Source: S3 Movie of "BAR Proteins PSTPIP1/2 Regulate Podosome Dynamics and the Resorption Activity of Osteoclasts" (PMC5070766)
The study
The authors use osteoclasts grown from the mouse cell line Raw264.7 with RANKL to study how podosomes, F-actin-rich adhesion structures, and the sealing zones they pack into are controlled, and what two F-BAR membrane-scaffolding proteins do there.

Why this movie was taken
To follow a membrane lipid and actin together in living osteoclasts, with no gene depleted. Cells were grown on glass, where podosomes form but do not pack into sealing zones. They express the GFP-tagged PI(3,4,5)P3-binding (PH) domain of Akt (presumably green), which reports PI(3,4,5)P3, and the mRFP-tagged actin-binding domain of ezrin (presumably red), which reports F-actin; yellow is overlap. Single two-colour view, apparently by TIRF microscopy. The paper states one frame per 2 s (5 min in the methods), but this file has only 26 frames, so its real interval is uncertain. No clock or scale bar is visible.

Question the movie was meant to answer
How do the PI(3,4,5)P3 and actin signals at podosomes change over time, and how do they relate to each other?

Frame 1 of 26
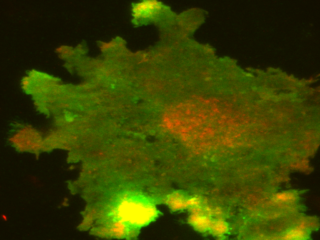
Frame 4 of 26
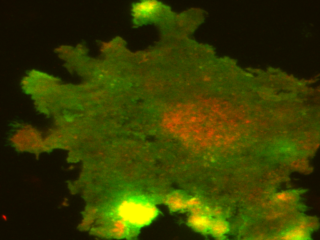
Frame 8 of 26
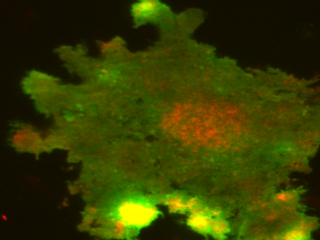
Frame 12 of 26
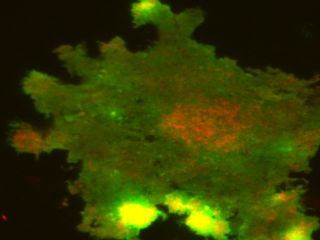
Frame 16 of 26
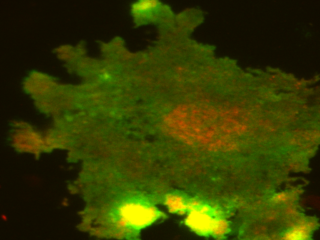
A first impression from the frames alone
A PI(3,4,5)P3 domain pulses twice in place without building visible F-actin. Seen: Akt-PH rises by frames 2-6, falls to a low near 9, returns as a tighter focus at 11-12 and disperses by about 17, with no matching F-actin rise. Inference: lipid production can recur at one site and yet fail to trigger actin, so lipid alone may be insufficient, or a second requirement (integrin engagement, Cdc42/WASP, an F-BAR scaffold) may be missing there. The second pulse is more compact than the first, so the refired source may be more localised. A membrane-only event such as a macropinosome or fusing vesicle is another possibility.

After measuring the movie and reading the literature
Twice-pulsing lipid patch contains an actin dot
A patch of the membrane lipid PI(3,4,5)P3 really does brighten twice at one spot in an osteoclast, but a small actin dot sits inside it and clearly flares around the second pulse, so the patch cannot be called actin-free; whether actin changed with the first pulse is unresolved.

In this osteoclast a soft patch of PI(3,4,5)P3, reported by the Akt PH domain, brightens between the central actin field and the right margin. The first reader saw it pulse twice in place without actin. The double pulse is real. Amplitude reaches 61 at frame 5, falls to 37 at frame 9, returns to 59 at frame 11 and is about 21 by frame 17, at a fixed centre. Drift, saturation, repeated frames and whole-cell brightness do not explain it [1, 6]. The second pulse is barely tighter [6].

The absence of actin does not hold for the second pulse and is unresolved for the first. Averaged over the patch, red actin signal falls, which is what the merged image shows [14]. In the red channel alone a compact dot lies inside the patch [13]. Around the second pulse it brightens at frames 8-10 and vanishes by 13, peaking two frames before the lipid; its swing is at the 99th percentile for the cell [15, 34]. In the first pulse the dot is present but barely changes, and does not correlate with the lipid (-0.21) [34]. Its flare could also be a late response to that pulse. So one of two pulses here has a clear actin change.

I then counted the whole movie. Red is raised at 15 of 65 green events, against about 3 expected [34]. Of 20 larger lipid pulses at 17 sites, 8 have a clear dot flare and 12 do not. Red leads in 6, coincides in 7 and follows in 7 [34]. Lipid and actin are therefore associated in this cell, without a fixed order. That speaks against my earlier reading that actin generally comes first, although the source paper's 35-podosome mean does show actin peaking earlier, with wide error bars [30]. Its example podosome has the same layout, a dot inside a wider cloud [12].

The best reading, an inference at about 55%, is a weak podosome-like dot with a lipid cloud that flares twice. A lipid patch only loosely tied to the dot is the main rival (27%). Membrane approach to the glass is unlikely, because patch-wide red falls as green rises, but there is no neutral marker. The paper's other glass movies carry a different green reporter [8, 9]. No podosome marker or perturbation is available, so cause and mechanism are untested.

Podosome actin oscillates in place in dendritic cells [32], PI(3,4,5)P3 accumulates at macrophage podosomes [33], and lipid patches can exist without actin in Dictyostelium [29]. What remains new is a double lipid pulse at one dot-bearing site in one cell. The inference that lipid alone is insufficient to trigger actin is not supported, though the first pulse does not exclude it.

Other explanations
1. Excitable PI(3,4,5)P3 patch only loosely tied to actin, the dot being partly a bystander: about 27%. For: pulse 1 is as large as pulse 2 while the dot barely changes; 12 of 20 domain pulses lack a clear red flare [34]; such patches persist without actin filaments in Dictyostelium [29]. Against: lagged match rare elsewhere [21]; pulse 2 flare at the 99th percentile [34]. 
2. Lipid that fails to trigger actin (first reader): about 12%. For: pulse 1 not excluded; no red rise across the patch. Against: a dot is present throughout both pulses, and its f8-10 flare could even be a delayed response to pulse 1. 
3. Membrane approach, focus or illumination: about 3%. Patch-wide red falls as green rises about 40% [1, 7, 14]; drift <=1 px [6]. The red reporter is only a partial control. 
4. Macropinosome or vesicle fusion: about 3%. No ring, hole or spreading front [2]; fixed centre over two pulses.

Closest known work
PMC5070766 (source, opened in part) is nearest: same probe, same dot-in-cloud layout, actin peaking before lipid on average. Differs: no recurrent pulse; its lead is seen here at pulse 2 but not as a rule (6 of 20). 
PMC11933580 (opened in part): PI(3,4,5)P3 probe PH-Grp1 at macrophage podosome cores, rising with F-actin; PI3K upstream of Cdc42 in assembly. Differs: 10 s interval, no double pulse reported in the passages read. 
PMC10202956 (opened in part): podosome actin oscillates at one site in dendritic cells, period of minutes; no lipid. 
PMC5154761 (opened in part): Dictyostelium PIP3 patches with actin regulators at the rim, persisting without filaments; no central dot. 
PMC12111861 (review, opened in part): coupled calcium, phosphoinositide and standing actin oscillations in mast cells. 
PMC11079865, PMC8479871 (not opened, abstracts only): self-organised and pinned PIP3 waves. 
Left as new: only a double lipid pulse at one dot-bearing site in an osteoclast.

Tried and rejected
Actin leading lipid as a rule: rejected by counts (6 lead, 7 coincide, 7 follow of 20 pulses) [34]; the 65-event average is also symmetric around lag 0 (2.38, 2.42, 2.37 at -1, 0, +1) [14]. Two matching actin rises at this site: rejected for pulse 1 (correlation -0.21) [34]. 'A second site has a dot flare at each pulse': (76,106) has a clear flare at f8 (97th percentile, lag 0) but not at f17 (76th) [34]. Patch-wide red average: supports 'no actin' but hides the 2-3 px dot [7]. Marginal clusters as timing control: saturated at 255 [7]. Domain measure in S4/S5: wrong reporter [20].

